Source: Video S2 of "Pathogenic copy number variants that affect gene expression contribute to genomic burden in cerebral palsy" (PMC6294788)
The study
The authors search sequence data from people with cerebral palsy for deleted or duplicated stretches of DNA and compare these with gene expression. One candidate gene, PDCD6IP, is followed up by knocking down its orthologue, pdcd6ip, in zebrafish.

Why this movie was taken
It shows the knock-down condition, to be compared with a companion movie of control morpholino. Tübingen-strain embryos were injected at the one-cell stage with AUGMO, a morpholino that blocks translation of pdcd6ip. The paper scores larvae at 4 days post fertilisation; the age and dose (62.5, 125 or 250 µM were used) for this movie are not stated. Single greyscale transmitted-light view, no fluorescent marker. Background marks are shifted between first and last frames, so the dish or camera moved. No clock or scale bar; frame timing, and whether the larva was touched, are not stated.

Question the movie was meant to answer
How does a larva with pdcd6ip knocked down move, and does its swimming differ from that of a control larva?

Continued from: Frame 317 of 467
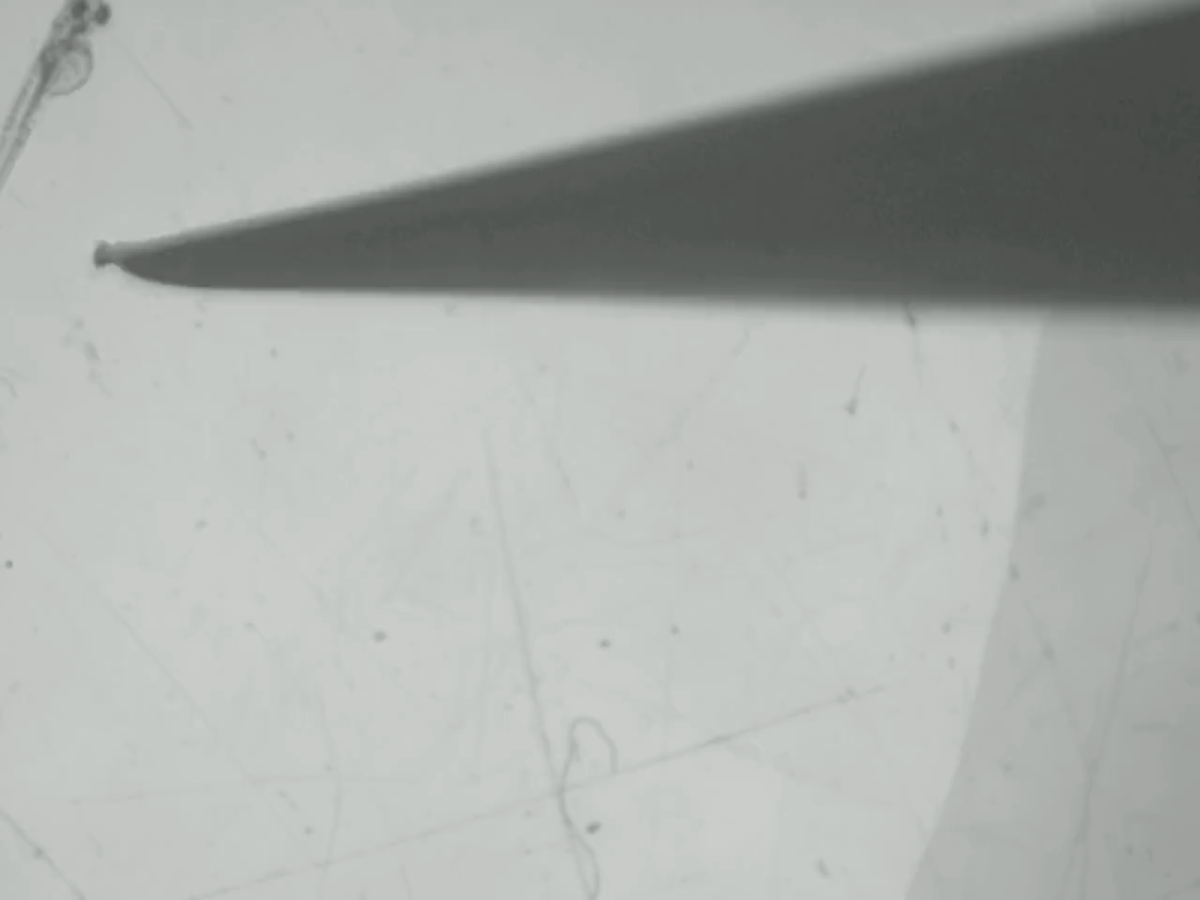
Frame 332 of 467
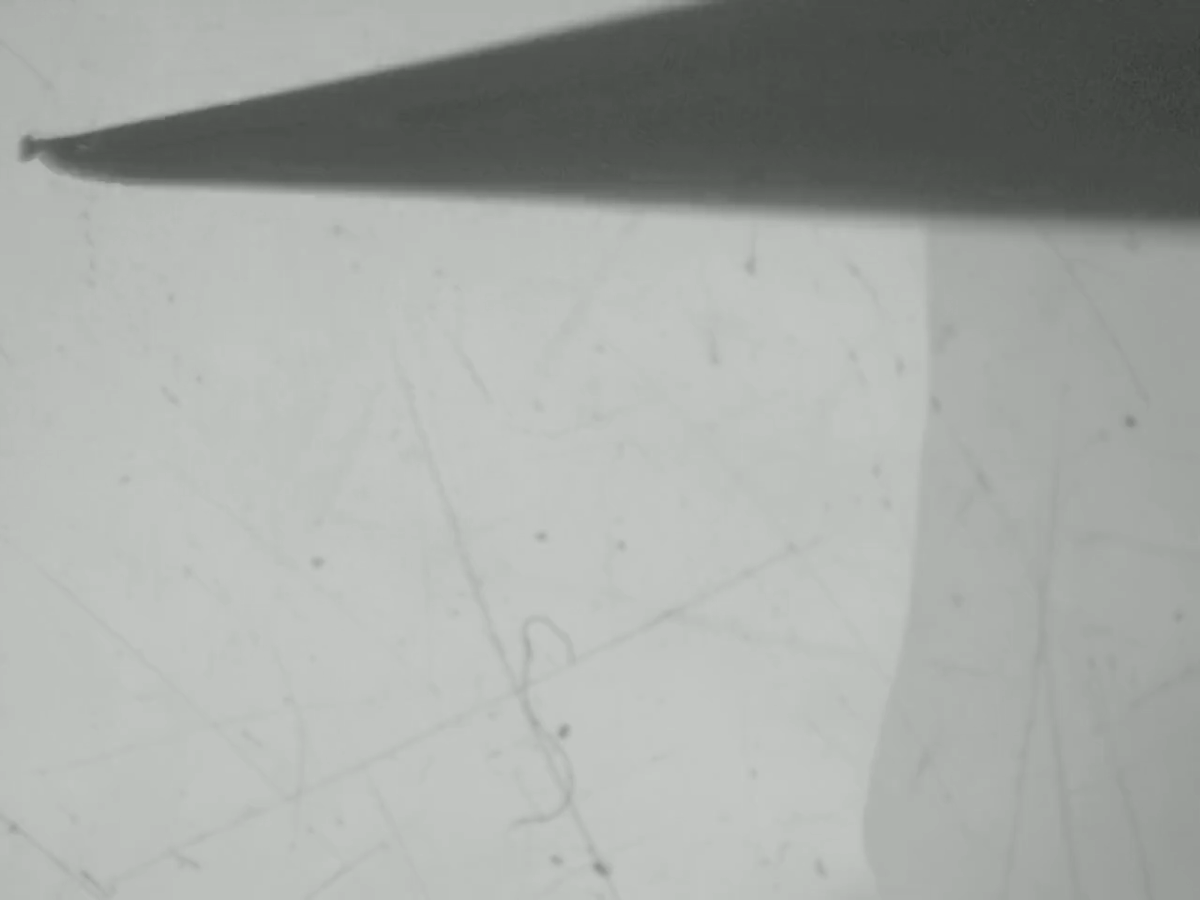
The larva makes only a small headward advance before it leaves view, so this adds little evidence for a strong touch-evoked swim. As the tip closes in, the trunk smears and bows and the yolk moves about 0.15 of a body length while the dish marks hold still. The smear begins before the tip overlaps any part of the trunk still in view, which favours a weak stroke by the larva's own muscle, though its tail is hidden and water pulled along by the tool could add to it. No sharp bend or clear new bellyward turn is visible.

The dish or camera then shifts, which explains much of the larva's departure. The last stretch of trunk vanishes slightly sooner than that shift alone seems to predict, so the animal may also have moved itself, but too little of it remains to be sure.

Shading around the tip suggests it is distorting the water surface. Overlap with the trunk therefore need not mean skin contact, and my earlier touch assignments stay provisional. Posture and recovery cannot be judged while the larva is out of view.

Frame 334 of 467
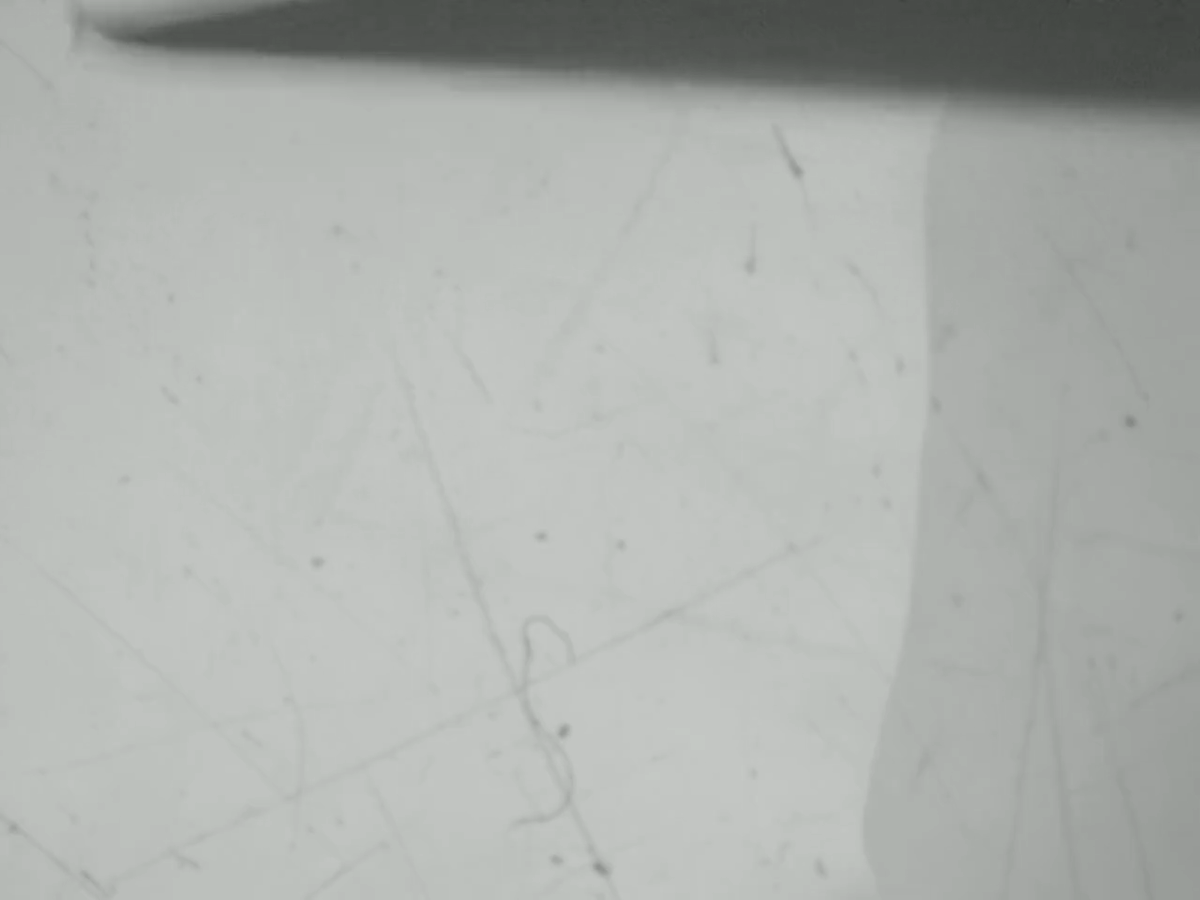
The larva stays out of view, so these frames show nothing new about its muscle output, posture or response to touch. The dish marks hold still, so the earlier shift of dish or camera has stopped, and the animal has not swum back into the field in these few frames. It could be resting just beyond the edge or still swimming there.

Only the tool moves, drawing away sideways within two frames. The dark streak it uncovers keeps its place and is a mark on the dish, not the larva's tail. If the animal was still being touched or disturbed by water flow, this withdrawal may be easing that stimulus, but its distance from the tip is unknown. Its absence should therefore not be read as either a successful escape or a failure to respond. The bellyward turning bias and the lack of held upright balance stand as before, untested here.

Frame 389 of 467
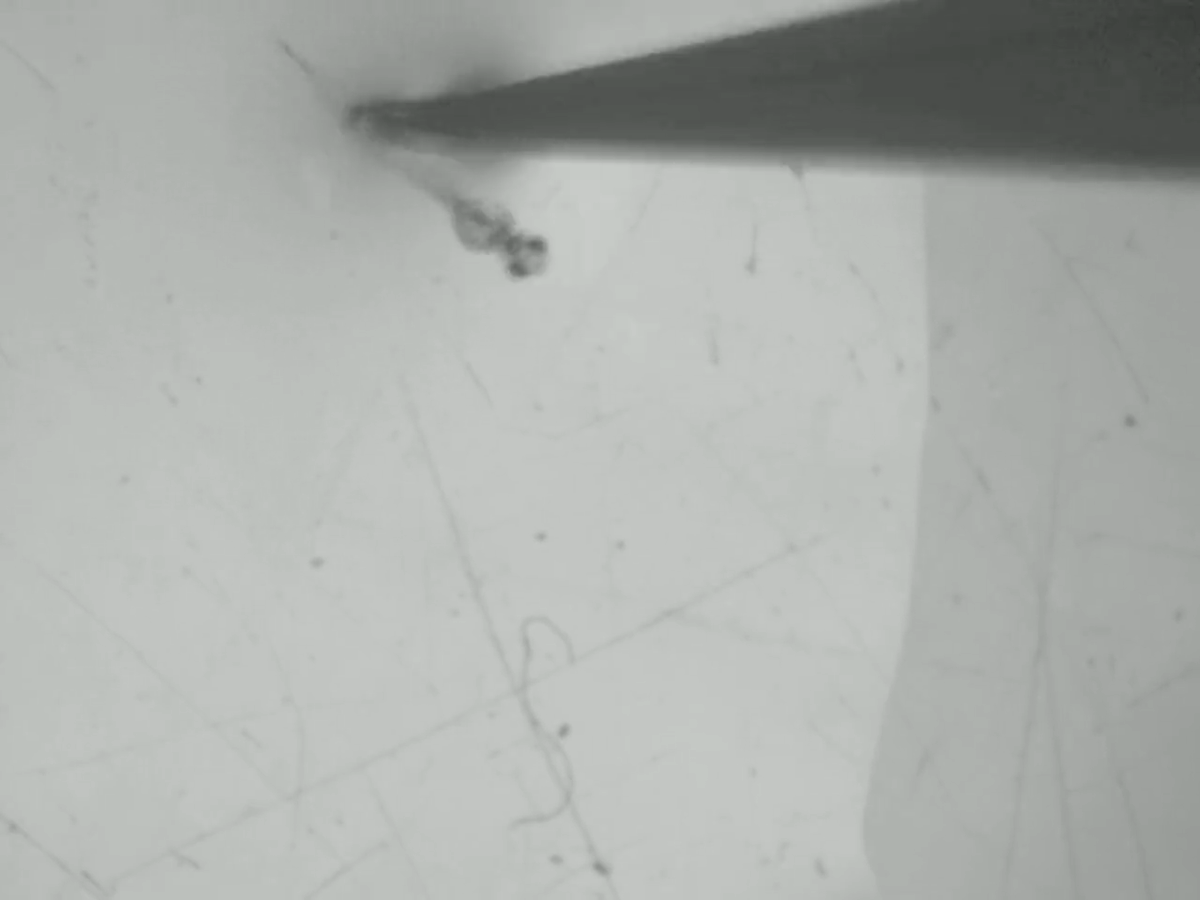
The larva swims back into the field head-first, so its spinal circuits and trunk muscle still restart propulsion after the earlier pokes. It stays away for about 20 frames as the tool withdraws; then its head appears and advances in small pushes while the dish marks hold still, which rules out another dish shift. The heading first swings roughly 30° bellyward and then back by about as much, as alternating bends would produce, so re-entry shows no lasting turn. No tool is in view at first, but shading at the edge appears before it does, so one may already be near the hidden tail. The body is also moved sideways, nearly across its own heading, by about 0.2 of a body length just before the tool shows: more like drag by moving water than swimming.

Once the tip overlaps the tail, the whole body blurs and the larva travels about half a body length within three frames, with almost no net turn. The tool lifts out of view during this burst, so it cannot have shoved the animal along; trunk muscle drove it, probably after touch. When the tool returns and reaches the mid-trunk, the larva shifts sideways again, then hardly moves.

Both eyes now show, so the larva is rolled off its side, but held upright balance is not demonstrated.

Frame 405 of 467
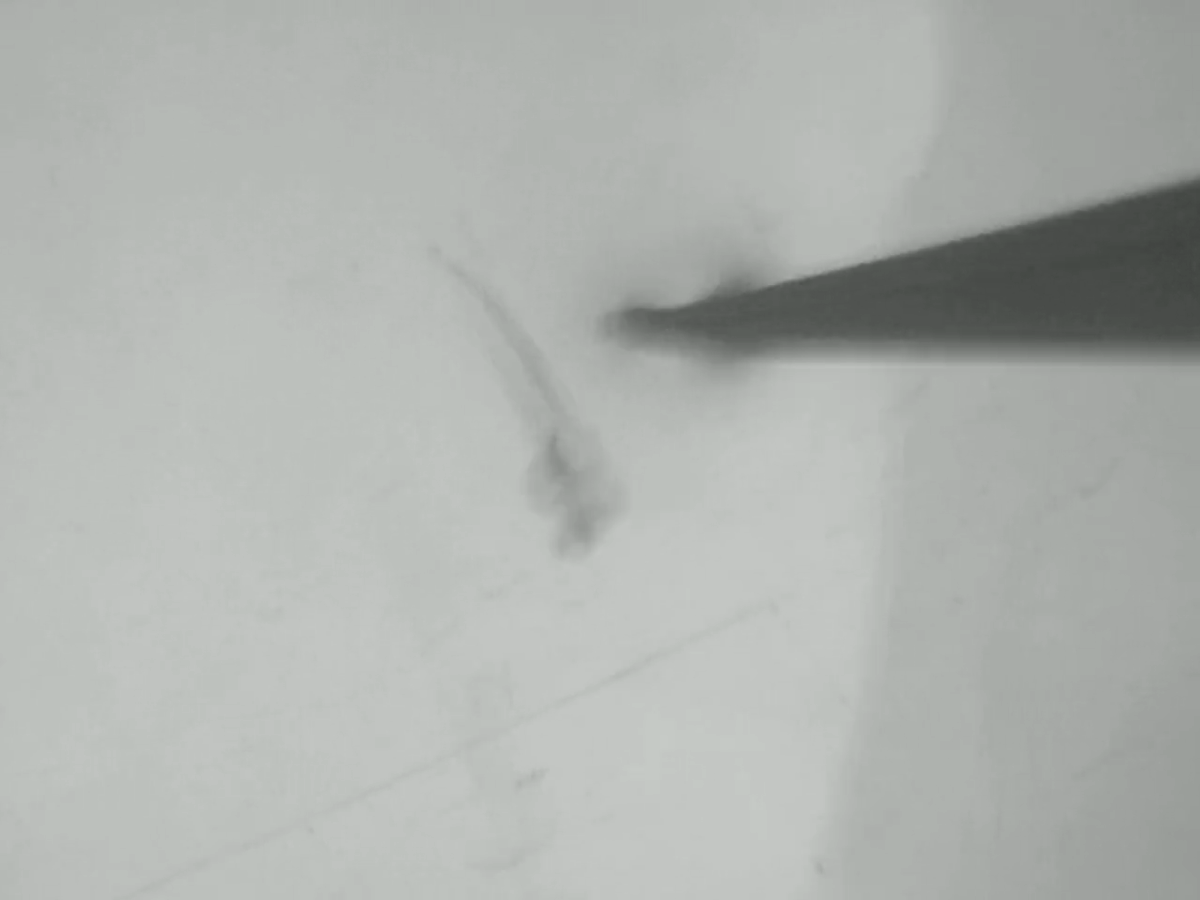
The larva again turns touch-range stimulation into one brief burst, so the path from trunk skin to spinal circuit to muscle still works late in the test. First the tail curls bellyward while the tool pulls away in the opposite direction. It then snaps straight as the body moves forward about a tenth of its length. Shoving cannot easily explain this, so trunk muscle probably drove it, perhaps as a delayed response to the earlier contact.

When the tip returns over the trunk, the body smears, turns about 30° bellyward and travels roughly a third of a body length. A nudge may contribute, and the turn also leads away from the tool, so it cannot separate escape from the turning bias. The next tail smear adds only a small advance. The fully straight trunk between efforts again argues against strong fixed curvature.

The dish marks then shift and lose focus, so the last displacement is not reliable swimming. The yolk now looks more central, suggesting another roll, but blur leaves upright balance unproven.

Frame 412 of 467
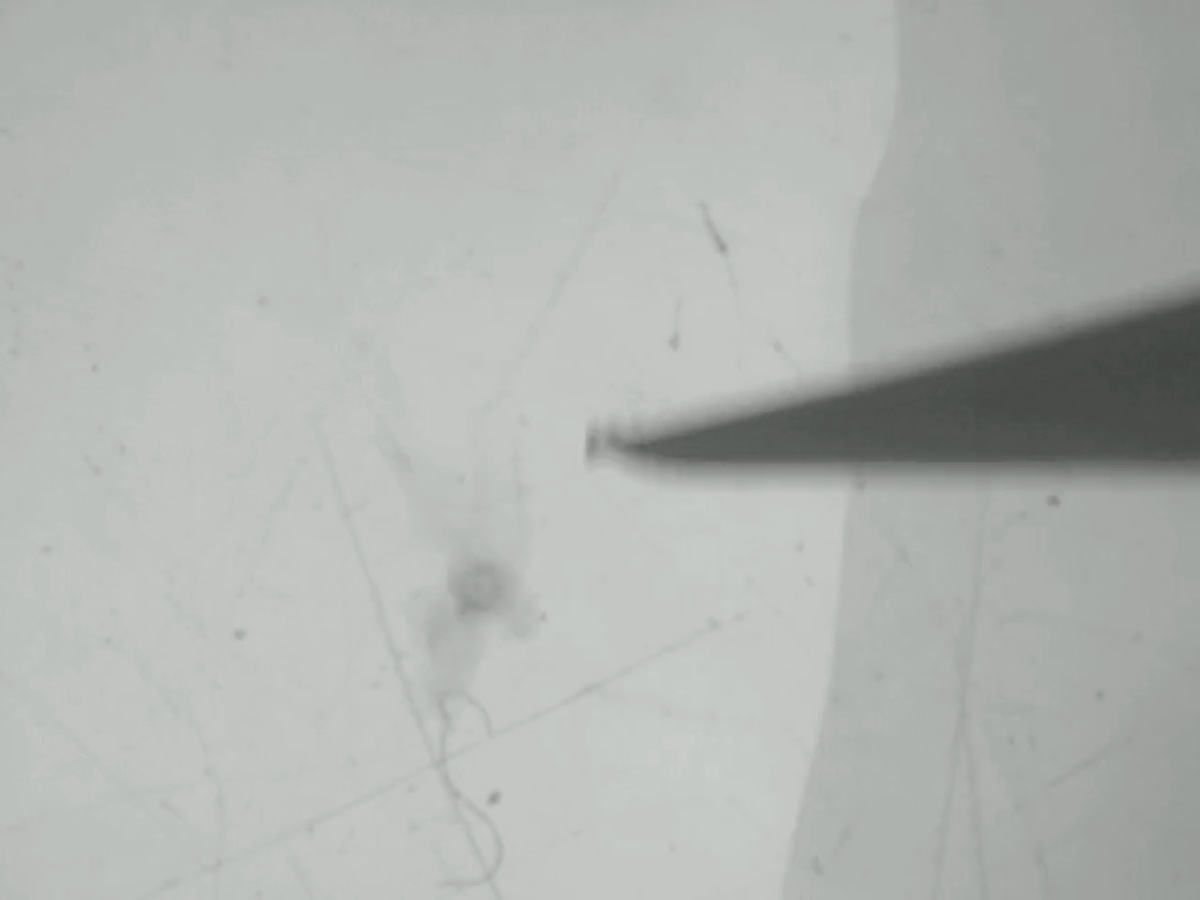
The larva now produces a vigorous bend without visible contact, so its circuits can still recruit trunk muscle strongly late in the test. Just before this, it sits sharp with the tail curled bellyward, then shifts about a sixth of a body length forward and toward its belly while the tail smears. A weak stroke or water pushed by the tool could explain that shift. As the tool then sweeps alongside, still roughly a third of a body length away, head and tail suddenly smear into branching streaks around a nearly stationary yolk, while the dish marks stay crisp. The body is probably pivoting, with strokes to both sides within one exposure. Flow or vision may have triggered it, or it may be spontaneous.

The head seems to sweep bellyward, away from the tool, but the blur hides the final heading. In the sharper views the yolk bulged to one side, so I was probably wrong to read the blurred central yolk as another roll. Upright balance remains unproven.

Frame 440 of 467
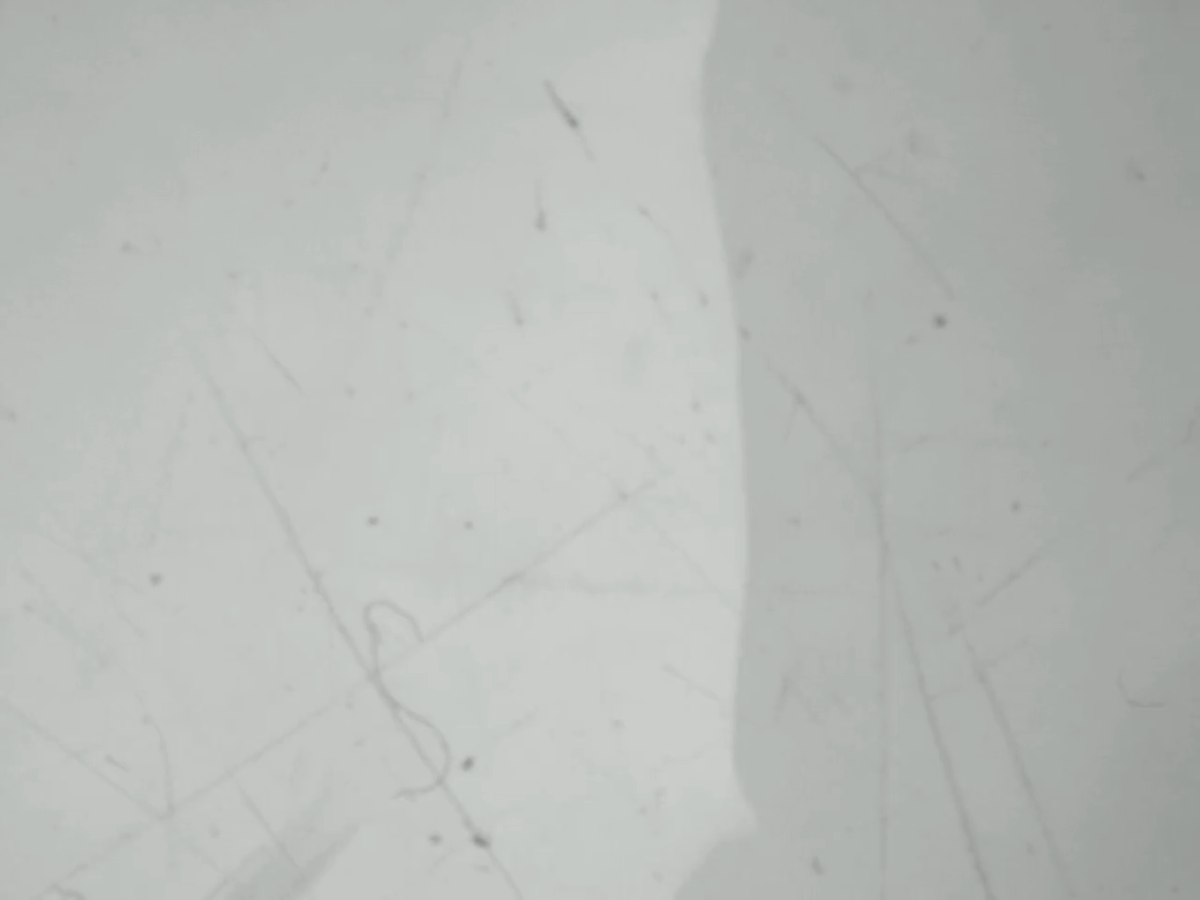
The larva gives three short propulsive efforts, the last with no tool in view, so its spinal circuits and trunk muscle can still restart swimming late in the test. The vigorous bend carries the yolk about 0.4 body length and leaves the body turned nearly 50° toward its belly, away from the tool; then the animal stops, sharp and nearly straight. The tip next overlaps the mid-trunk for about two frames and draws back, and the larva barely stirs. Only when the tip closes in again beside the trunk does the body blur and advance roughly 0.6 body length relative to the dish marks, much farther than the tool moves. This could be a delayed touch response or a reaction to water flow, since surface distortion around the tip leaves contact uncertain.

The dish or camera shifts and rotates by about 9° during this burst, enough to explain most of the small heading change. This nearly straight run therefore weakens the idea that every effort must veer bellyward. After a rest, the larva vanishes within a few frames while the dish marks hold still, probably leaving the fan-shaped tail smear at the edge, so it swam away. A stimulus outside the view remains possible. The yolk still bulged to one side at rest, without evidence of righting.

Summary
Hindbrain and touch-sensory neurons start larval swimming by driving spinal circuits, whose motor neurons contract the left and right trunk muscles in turn against the notochord. In this pdcd6ip-morpholino larva, that chain still works at least in part. Times are frame numbers, because the movie has no clock.

- 1–111: The larva starts on its side, then swims in short efforts with pauses, turning bellyward and ending partly rolled.
- 111–240: It makes its longest run, nearly three body lengths by 169, rolls, leaves the field and returns.
- 252–284: A tool is in view. The larva makes a fast turn of about 70° before any contact, then turns again after an apparent tail touch.
- 284–332: Apparent touches bring variable responses, from no movement to half a body length. A dish or camera shift complicates its exit by 332.
- 332–440: It re-enters, bursts forward after tail overlap while the tool retreats (381–383), makes a vigorous pivot without visible contact (412), and swims out of view with no tool visible. It does not return by 467.

Held upright balance was never evident.

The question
The movie shows how this larva moves: in brief, self-propelled bursts, mostly less than a body length, with frequent bellyward turns and a side-lying or partly rolled posture. It swims before any tool appears, and frames 295, 317 and 381–383 give the best evidence of touch responses. So it is not paralysed.

The companion control larva looks different. It rests back-up and motionless, with both eyes visible, heavy pigment and a slim yolk, until the tool arrives at about frame 75. It too barely responds to the first overlaps, but then crosses about one and a half of its own body lengths within roughly one frame and leaves. The knock-down larva's fastest step is about half a body length per frame. These two larvae therefore differ in posture and in the strength of their best burst. That is not yet a knock-down effect: age, dose, frame timing and magnification are unstated, touches were uneven, and one larva of each kind cannot separate loss of Pdcd6ip from morpholino toxicity or delay.

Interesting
1. Unstable balance. The larva lies on its side or partly rolled and never clearly rights itself, unlike the control. A vestibular defect (fish without a working utricle circle, roll and cannot stay upright, PMC10151581), an uninflated swim bladder or young age could explain this. I am fairly sure of the posture, unsure of the cause. Test: image otoliths and swim bladder, and measure righting against age-matched controls.

2. Bellyward turning. Most clear turns go toward the yolk, including some toward the tool, but the burst at 381–383 and the run at 424–430 were nearly straight. Yolk drag, roll or uneven muscle drive are possible; straight resting trunks argue against strong fixed curvature. Confidence is moderate. Test: high-speed filming from two angles, with motor-nerve recordings.

3. A bulging yolk and sparse pigment. The control has a slim yolk and dense pigment, so this larva may be delayed, but it may also simply be younger, or have oedema or poor yolk use. I am sure of the difference, unsure of its meaning. Test: stage siblings and measure yolk area over days, with pdcd6ip mRNA rescue and a mutant line.

4. Bursts that fade. In cultured neurons, Alix is needed to retrieve synaptic membrane after intense firing (PMC9200306), so its loss might shorten strong swims. This is a guess; normal larvae also swim in bouts. Test: record motor output during repeated, timed stimuli.

